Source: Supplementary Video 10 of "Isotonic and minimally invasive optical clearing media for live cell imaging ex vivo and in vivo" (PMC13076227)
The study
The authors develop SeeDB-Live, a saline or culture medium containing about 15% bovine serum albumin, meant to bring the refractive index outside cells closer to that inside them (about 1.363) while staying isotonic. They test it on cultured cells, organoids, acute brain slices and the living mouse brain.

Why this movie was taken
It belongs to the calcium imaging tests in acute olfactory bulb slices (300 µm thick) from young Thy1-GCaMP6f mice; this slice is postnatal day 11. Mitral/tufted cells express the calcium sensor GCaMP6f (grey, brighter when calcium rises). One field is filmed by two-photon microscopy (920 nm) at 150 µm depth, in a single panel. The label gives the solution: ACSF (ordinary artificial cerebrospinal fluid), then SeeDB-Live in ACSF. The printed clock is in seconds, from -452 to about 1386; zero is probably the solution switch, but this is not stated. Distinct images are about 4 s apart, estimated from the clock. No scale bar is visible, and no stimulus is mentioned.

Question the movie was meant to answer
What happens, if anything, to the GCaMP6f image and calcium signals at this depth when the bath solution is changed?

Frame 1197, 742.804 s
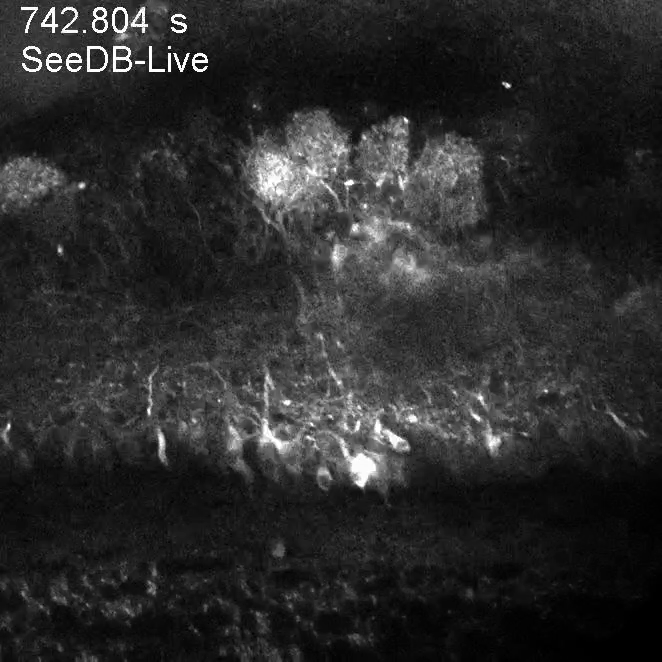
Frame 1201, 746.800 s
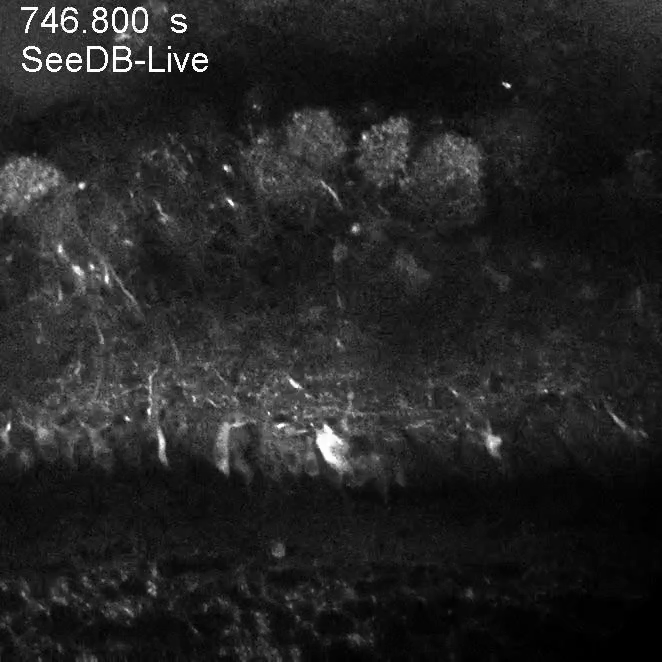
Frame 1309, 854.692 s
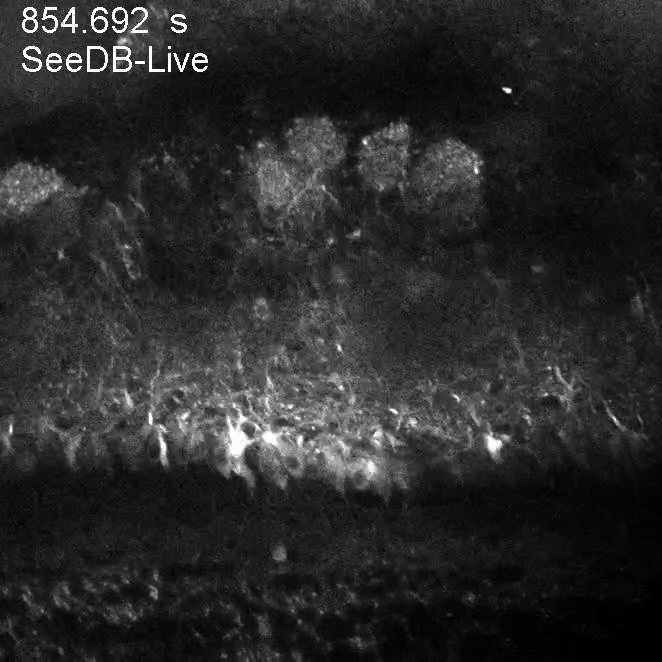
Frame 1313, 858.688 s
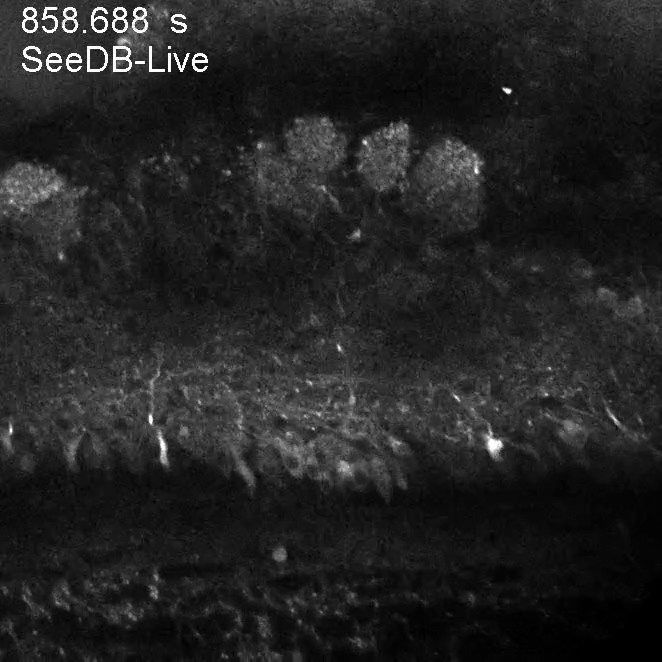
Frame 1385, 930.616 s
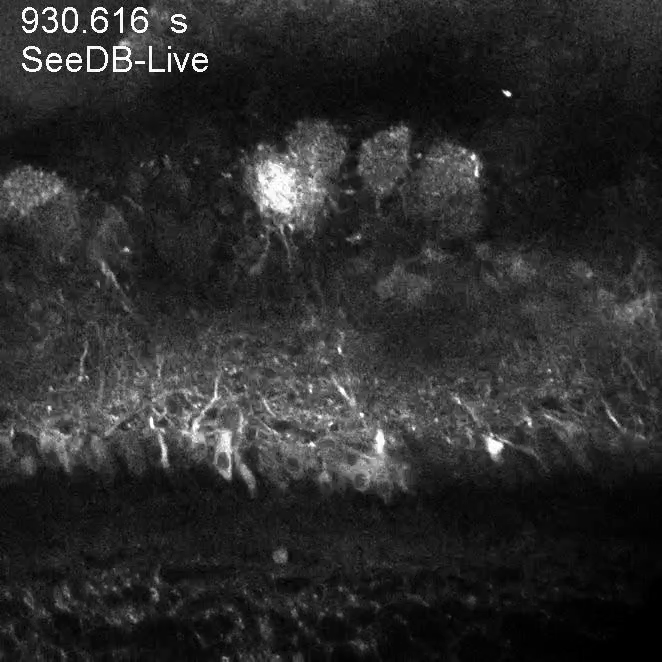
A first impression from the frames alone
A fixed tufted-cell cluster fires as one unit across glomerular borders. Seen: the same patch of small somata lights at 743, 1050, 1142, 1190 and 1266 s. At 1050 and 1266 s individual thick dendrites stand out inside neighbouring tufts whose general glow rises little, so a subset of each glomerulus's cells fires while most of its tuft does not. Known: synchrony is expected mainly among cells of one glomerulus. Inference: these cells form an assembly defined by cell type or position rather than by glomerulus, perhaps linked by interglomerular interneurons, glutamate spillover, gap junctions or a shared modulatory input.

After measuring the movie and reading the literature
Tufted-cell events cross several glomeruli together
In one young mouse olfactory bulb slice, a band of output cells beneath several smell-processing units lit up together in six events over eleven minutes, while in most of these events the units themselves glowed much less; which cells joined, and in what order, varied.

Two tests that would settle this cannot be run on this movie: timing finer than 4 s, and tracing every soma to its glomerulus in depth. No pharmacology or same-plane ACSF control exists either. What follows is one slice.

Mitral and tufted cells each normally send one apical dendrite to one glomerulus, and spontaneous bulb activity is reported to become glomerulus-specific from postnatal day 3. Here a band of somata beneath several glomeruli flashes in six events between 743 and 1302 s. In five of the six, 8-13 of 15 somata are active after neuropil subtraction, against a shuffle limit of 7; the 743 s event fails that test. The image is stable and hardly saturated.

At 1050 and 1266 s, dendrite branches at or in tufts B and C rise 62-147% while those tufts rise 10-23%. For D the contrast is weak, and at 743 s every tuft rises by 63% or more. A soma that by position feeds D and a trunk running toward A/B are active together in three of six events, and four dendritic paths lead to different targets. One glomerulus alone is therefore unlikely to explain the events, but most somata remain unassigned.

'A fixed unit' does not hold. The right end fires alone at 931 and 1354 s, and outside large events the two ends correlate at 0.05. Nor is there one direction: the right leads in two of six events, left/centre in one, and three are unresolved. Deep layers on the right glow in all six, but mitral-layer ROIs there exceed shuffle in only two, so mitral recruitment is not established.

I infer a local, spontaneous cross-glomerular event rather than a privileged cell-type assembly, at about 50%. The nearest precedent, from the same laboratory, is glutamate-driven waves at P1-2, with synchrony restored at P6 by partial GABA-A block. Tufted cells of different glomeruli also synchronise at gamma frequencies. What is left as new is age and cellular detail. I class it as a new case of a known kind.

The source paper shows the field in Fig. 3l, with hot patches in the band, but what I read does not discuss their timing. The figure says P9, the video P11.

Against generality, Video 9 shows no excess superficial synchrony in three of three panels, though it detects mitral synchrony and is short. An effect of the medium or slicing remains possible. Fast imaging with glutamate, GABA and gap-junction blockers, in ACSF and SeeDB-Live, would decide.

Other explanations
1. A stable tufted assembly defined by cell type or position (first reader): ~22%. For: same band in 6 events; mitral ROIs join above shuffle in only 2. Against: ends fire separately (931, 1354 s), left-right r 0.05 outside events, and a left band also co-activates at 1302 s (16/25, null 8), so the patch is not unique.

2. Cells of one glomerulus only: ~8%. Against: one soma followed into tuft D (1298 s), one into D's right edge (995 s), one trunk toward A/B and one ending at the C/D border. That is 4 paths, against 15 somata counted; the home glomerulus of most cells is unknown, in one optical plane.

3. Hyperexcitability from slicing or the medium (6.1 mM Ca2+, 2.9 mM Mg2+, lowered Cl-, BSA): ~17%. For: putative spreading depression in one excluded high-Na+ slice. Against: events last 1-2 frames; reported mitral frequency unchanged. ACSF at the same plane is not available.

4. Glow, motion or detector artefact: ~3%. Against: resolved somata and dendrites, stable image, shuffle test. Glow does inflate raw correlations and probably the deep-layer rise.

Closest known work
Nearest: PMC11873734 (opened at passages; review of Fujimoto et al. 2023, primary paper not opened). Same: spontaneous GCaMP6f activity crossing glomeruli, generated in the bulb, also ex vivo. Differs: P1-2 waves, glomerulus-specific from P3. Left as new: an older slice with single-soma and dendrite detail in the tufted layer, in one slice.

PMC8553344 (opened): tufted cells synchronise more than mitral cells, including pairs of different glomeruli. Differs: light-evoked, gamma, milliseconds.

PMC12044044 (opened): CCK superficial tufted cells, one apical dendrite per glomerulus, intraglomerular electrical coupling. Differs: no population events across neighbouring glomeruli in the passages read.

PMC3655022 (opened): CCK superficial tufted cells form an infraglomerular band. It cites Ma and Lowe 2010 on correlated tufted firing, which is not in the open collection and could already contain part of this.

PMC7782477, PMC6620393, PMC6096045: abstracts only.

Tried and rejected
- 'Fires as one unit': rejected as worded; sub-groups fire alone and order shifts.
- 'Only a subset fires' as a rule: rejected; all tufts rise at 743 s, A and D fire wholly at 1294-1302 s.
- My own draft reading of right-to-left spread in three events: withdrawn; only 2 of 6 are right-first and 1294 s starts left/centre.
- My own draft claim that mitral cells join throughout: narrowed to 2 of 6 events above shuffle.
- Motion, gain steps, saturation, spliced frames: rejected.
- Raw soma correlations (mostly 0.5-0.95): not used, inflated by glow.
- Presence in ACSF: not testable, different plane and too dim.
- Full soma-to-glomerulus assignment and within-4-s timing: not possible in this movie.

